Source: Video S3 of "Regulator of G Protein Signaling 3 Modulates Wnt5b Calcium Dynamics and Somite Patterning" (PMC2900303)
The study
RGS proteins can speed up the switching-off of G proteins. The authors reduce rgs3 or wnt5b with antisense morpholinos in living zebrafish embryos and image intracellular calcium while somites form.

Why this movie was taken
It is one of a set comparing wild-type, morpholino-injected and co-injected embryos. This embryo received rgs3 morpholino together with rgs3 RNA. It also carries the calcium dye Fura-2, injected at the one-cell stage. Single panel, dorsal posterior view, aimed at the developing somites and tailbud; no structure, clock or scale bar is labelled. Each frame is a pseudocolored ratio of 340 and 380 nm excitation images: blue is low calcium, yellow/red is high. Widefield epifluorescence, image pairs every 15 s. The caption says two hours, but 128 frames at 15 s would be about 32 min, so the real duration and frame spacing are uncertain. Pixel size is not given.

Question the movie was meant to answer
Where, when and how does calcium change in the trunk and tail region of an embryo given both rgs3 morpholino and rgs3 RNA?

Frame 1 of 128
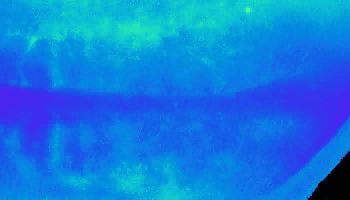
The trunk and tailbud are extending the body axis here: tailbud progenitors feed the presomitic mesoderm, which is cut into paired somites on either side of the notochord and neural tube. In zebrafish, non-canonical Wnts such as Wnt5b can act through Frizzled receptors and G proteins to activate phospholipase C, and the resulting IP3 releases calcium from the ER in brief, often single-cell pulses. An RGS protein such as Rgs3 would speed GTP hydrolysis on Gα and so limit how long or how often each pulse fires. This embryo has endogenous rgs3 knocked down and rgs3 RNA added back, so it tests whether restored Rgs3 brings back calcium dynamics.

At the start, the tissue is mostly quiet. The Fura-2 ratio is lowest along the midline and in the region that widens toward the probable tailbud, and moderately higher in the flanking tissue, where transverse bands at the opposite end probably mark formed somites. These broad differences may partly reflect tissue thickness, yolk or out-of-focus light rather than resting calcium. One small, sharp lateral spot stands above its neighbours and could be a cell in a calcium transient, but only its disappearance in later frames would show that.

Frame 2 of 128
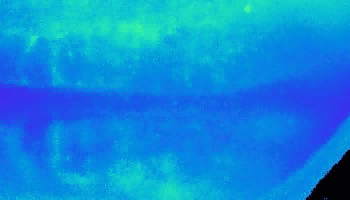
No cell in the trunk or tailbud clearly starts a calcium transient over this interval. The Fura-2 ratio rises slightly almost everywhere at once: in the midline, the flanking mesoderm, the tailbud region and the strip along the embryo's edge, with the earlier pattern preserved. IP3-driven release should begin in single cells or small groups and stand out from their neighbours, and even a wave would have an origin and a front. A uniform lift across such different tissues is more simply explained by a change in illumination or background between the paired exposures, although a small tissue-wide calcium rise cannot be excluded.

The small lateral spot is still raised above its surroundings, at nearly the same place. If it is a firing cell, its calcium has stayed high across one frame interval, which a pulse of tens of seconds would allow. A persistently high cell, perhaps damaged or dying, remains equally possible.

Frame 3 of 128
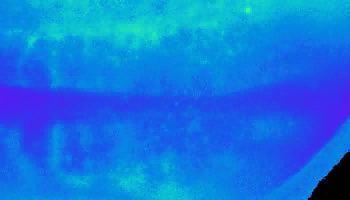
The trunk and tailbud remain without a clear new calcium transient. The Fura-2 ratio drops in the midline, flanking mesoderm, tailbud region and embryo edge together, undoing the previous rise. ER release and reuptake would be unlikely to rise and fall in step across such different tissues with no origin or front, so the reversal strengthens the case for fluctuating illumination or background. Faint mottling in the mesoderm beside the midline is no larger than this frame-to-frame flicker, so I would not count it as cells firing.

The small lateral spot stays high while its surroundings dim, and has now lasted three frames: about 30 s at the stated 15 s spacing, but nearly 2 min if the movie really spans two hours. A long pulse is still possible, though persistence makes a steadily calcium-loaded cell, perhaps a damaged one, somewhat more likely. So far, nothing shows whether the added rgs3 RNA has changed calcium dynamics.

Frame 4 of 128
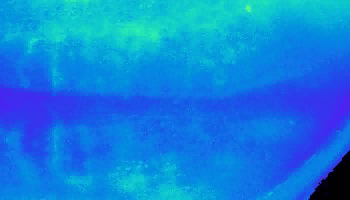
The trunk and tailbud still show no cell clearly starting a calcium transient. A tiny point in the flanking tissue beside the probable tailbud stands a little higher above its neighbours than before, but it was already slightly raised in the first three frames. It is therefore more likely a weak, steady feature than a new local onset of IP3-driven ER release, and it remains far below the lateral spot.

Elsewhere, the Fura-2 ratio rises slightly across midline, mesoderm and tailbud together, a second lift like the one already attributed to illumination. The embryo's edge also gains a low-ratio outer rim while its outline barely moves, which suggests the paired exposures are slightly misaligned. Sharp features would be altered the same way, so the small gain at the point may come from this and not from calcium.

The lateral spot persists for a fourth frame, further weakening the brief-pulse reading. Nothing yet shows how Rgs3 restoration affects pulsing.

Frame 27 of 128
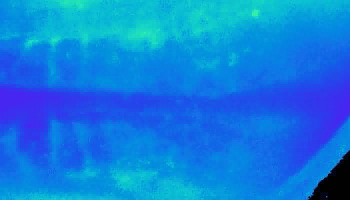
The paraxial mesoderm is maturing its second transverse boundary: the line posterior to the clear one now stands out on both sides of the midline, and the lateral somite margins form crisper arches. This boundary was already faintly present at the start, as a lateral notch on one side and a partial line on the other, so boundary cells are probably consolidating an existing cleft, and no somite rate can be read from it. The raised Fura-2 ratio along these boundaries may reflect tissue geometry rather than calcium.

The lateral spot is still high and has shifted tailward and slightly toward the midline relative to the somites. This suggests a persistently calcium-high cell carried by tissue movement. Its excess over the surroundings has slipped by about a quarter, mostly because the cell itself dimmed, so a slow calcium decline or a change in focus is possible. It flickers, but partly in step with the low-ratio edge rim, which now returns every third frame; such regularity points to the acquisition, so the flicker is not good evidence for pulsing.

The point beside the tailbud remains weakly raised through most of this interval and is strongest in the same misaligned frames. No clear pulsing attributable to restored Rgs3 is visible.

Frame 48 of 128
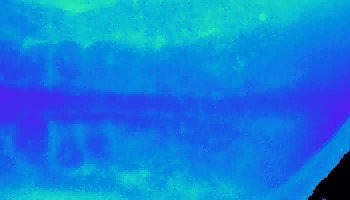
The paraxial mesoderm is closing off another somite. On one side of the midline a further boundary now lies posterior to the previous one, so two low-ratio somite cores sit side by side, each rimmed by a higher ratio. Across the midline, the lateral margin bulges into a matching arch, but its posterior cleft is not clear. Cells are probably epithelializing around each core, and the rims may reflect tissue geometry more than calcium. This is the first cleft whose appearance falls within the movie, from about frame 39 and still building, so it cannot yet set the pace.

The calcium-high lateral cell persists and has moved farther tailward and medially, which suggests tissue flow carries it; its excess over the surroundings keeps slipping slowly. A mottled patch in the mesoderm flanking the tailbud has also shifted tailward while its ratio stays about the same, so a small cell group is probably being carried along without a calcium change. The faint point beside the tailbud keeps reappearing, no stronger than before. No clear pulse has been resolved, and without the comparison embryos this sparse activity says nothing about rescue.

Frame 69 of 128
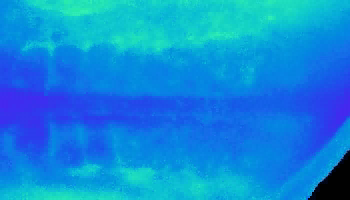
The posterior paraxial mesoderm is finishing another somite. The cleft behind the second low-ratio core now runs as a sharper line from the midline edge to the lateral margin, and across the midline the margin curves into a clearer arch with a notch just beginning behind it. Epithelialization of the boundary cells probably consolidates the first cleft, so on that side this is maturation more than a new segment.

The mottled patch in the mesoderm flanking the tailbud has moved tailward and medially, while the anterior somite boundaries have barely moved. That fits axis elongation with convergence carrying a small cell group along. Its ratio is unchanged. Its texture varies between frames, but misaligned exposures could cause that, so pulsing within it is unproven.

The lateral cell has drifted tailward too and nearly merges with its surroundings. Its own ratio has hardly changed over this interval while the tissue around it has risen, so the lost contrast does not show a fall in its calcium. A faint raised streak, first clear around frames 59-62, now lies along the lateral border of the mesoderm, level with the region ahead of the tailbud. I see no propagating wave or clear single-cell transient.

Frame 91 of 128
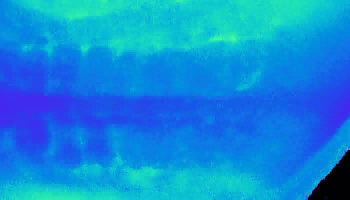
The newest somite pair is being walled off more completely. The cleft behind the second low-ratio core persists and has strengthened, and across the midline the matching notch has deepened between rounded lateral margins, about 20 frames after the cleft on the first side. A weak further arch behind it may be the next somite emerging. Boundary cells probably keep epithelializing here, without any calcium pulse that I can tie to it.

Beside the midline ahead of the tailbud, the mottled patch has resolved into a smooth crescent that holds its shape over several frames. This suggests cells lining a curved boundary, or a fold coming into focus. Kupffer's vesicle sits in the midline at the end of the notochord (PMC5800858), whereas the crescent lies to one side and the low-ratio midline strip continues tailward past it, so that identity is unlikely. Its stability argues against a brief IP3-driven pulse, though sustained calcium remains possible.

The streak along the lateral border has sharpened, and its excess over the neighbouring tissue has roughly doubled since frame 69, which could be a slow local calcium rise. The earlier lateral cell is now faint but can still be followed, drifting tailward at a steady ratio. No wave is visible, and rescue cannot be judged from this embryo alone.

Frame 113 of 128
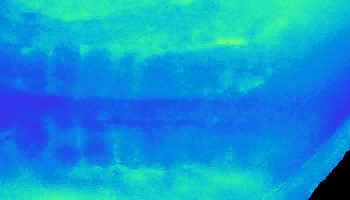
The paraxial mesoderm is adding another somite on one side. Behind the last notch, the weak arch noted earlier now ends in a raised-ratio line running from the lateral margin toward the midline. The line persists over several frames, so it is probably a new cleft. Across the midline, the posterior cleft has sharpened into a thin line, but a matching new one is not clear. The new cleft took shape around frame 90, about 20 frames after the previous notch on its own side and 40 after the previous cleft opened opposite. That is about 20-40 min if the movie spans two hours but only 5-10 min at 15 s spacing, so the longer duration is nearer the usual half hour per somite pair.

Beside the midline ahead of the tailbud, the crescent has slid slightly tailward and medially, and a second raised patch now sits on its anterior side. That makes a single smooth fold less likely and suggests a cluster of cells with a higher ratio, through sustained calcium or a change in focus.

The lateral streak has drifted slightly tailward and gained on its surroundings, so a slow local calcium increase is possible. A thinner raised line now runs headward from it along the lateral edge of the paraxial mesoderm, so the streak is probably the strongest part of a longer strip of tissue, not an isolated cell. Both streak and crescent outlast a typical IP3-driven pulse, and no wave or clear single-cell transient appears.

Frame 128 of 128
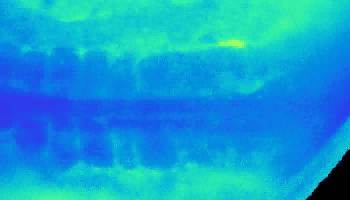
The paraxial mesoderm completes its newest boundary on both sides. Across the midline from the cleft noted last time, a matching raised-ratio line now separates a narrow block from a low-ratio core behind it, while the first cleft holds. Boundary cells are probably epithelializing; the left-right delay of about 20 frames may reflect visibility rather than timing. The new block is only about two-thirds to three-quarters as long as the somites ahead of it on both sides, so it may still be lengthening, or segments may be getting shorter.

The lateral streak is the main calcium candidate here: its excess over the neighbouring tissue nearly doubles over these 15 frames, most steeply in the last five to ten, while that tissue hardly changes until a general lift in the final frame. That spans about 14 min if the movie lasts two hours, or under 4 min at 15 s spacing. A sustained local calcium rise is now more likely than background, though focus could contribute. Because the streak lies on a raised line along the somite border, a strip of lateral tissue is a better guess than a single damaged cell. The crescent ahead of the tailbud persists with its texture flickering; a faint point beside it, present only in the last two frames, remains unconfirmed.

Formation of these somites thus coincides with sparse, slow calcium signals and no resolved wave or brief pulse. Whether rgs3 RNA restored normal dynamics requires the comparison embryos.

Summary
The trunk and tailbud lengthen while presomitic mesoderm is cut into somites. In zebrafish, Wnt5b-type signals can trigger IP3-driven calcium release, and Rgs3 should limit it by speeding Gα switch-off. One cleft already faint at frame 1 matures, and two more form: the first around frame 50 on one side and 70 on the other, the next around 90 and 110 on the opposite sides. That is about 40 frames per somite pair, or 36-38 min if the movie spans two hours and 10 min at 15 s spacing. Zebrafish make one about every 30 min at 28 °C (PMC4654481), so two hours fits much better.

Calcium activity is sparse. One lateral cell starts high, dims modestly over the first 40 frames, then holds a steady ratio while drifting tailward; it fades from view mainly because the surrounding tissue rises. A patch ahead of the tailbud becomes a crescent by frame 91, and a lateral streak strengthens through frame 128. A slow rise in the Fura-2 ratio is concentrated in the tail and lateral tissue, while the anterior midline and one somite flank stay nearly flat. The comparison movies also drift upward, so bleaching, background or thickness could explain it. Brief tissue-wide flickers and an edge rim returning every third frame early on are probably acquisition artefacts.

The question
The movie answers this partly. The clearest local change is the streak along the lateral border of the mesoderm, visible from about frame 60, roughly doubled in excess by frame 91 and nearly doubled again over frames 113-128. The crescent is also raised in frames 91-128. Both change slowly and persist, unlike brief IP3-driven pulses. Across all recorded frames I found no wave and no convincing cell-sized pulse; one a third as strong as the early lateral cell's excess would usually have been detectable, but weaker pulses, or ones falling between exposures, could be missed. By the same criterion the wild-type movie has only three weak candidates and the wnt5b-morphant movie none, so quietness alone does not show rescue. The rgs3-morphant movie has several one-frame flashes much larger than a cell, unlike anything here, but they could be drifting debris as well as calcium. With one embryo per group and different flicker, rescue remains unproven.

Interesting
1. The lateral streak lies on a raised line along the border of the paraxial mesoderm. Fainter lateral-border lines also emerge late in the comparison movies, so a normal strip of tissue, perhaps the intermediate mesoderm that forms the pronephros (PMC10640633), is more likely than a damaged cell; the strong streak on one side is distinctive here. Its small tailward shift resembles that of the tissue around it, so active migration is not shown. Confidence is high that it strengthens, low on identity. A pronephric reporter, a death dye and a genetically encoded calcium sensor would separate these.

2. The crescent is off the midline, ahead of the tailbud, and a second raised patch lies on its anterior side by frame 113. It may be a cell cluster with sustained calcium or a fold; Kupffer's vesicle, which sits at the end of the notochord, is unlikely. Confidence is low. Confocal stacks with a vesicle reporter, alongside a calcium-insensitive dye, would test this.

3. The last two clefts each appear about 20 frames earlier on one side, but the leading side switches, which argues against one side being consistently ahead; uneven focus or visibility could contribute. The newest block is also only about two-thirds to three-quarters as long as those before it, on both sides. Confidence is moderate for the measurements, low for their cause. Membrane-labelled 3D movies, with fixed embryos stained for a segmental marker, would measure delay and length across all injection groups.

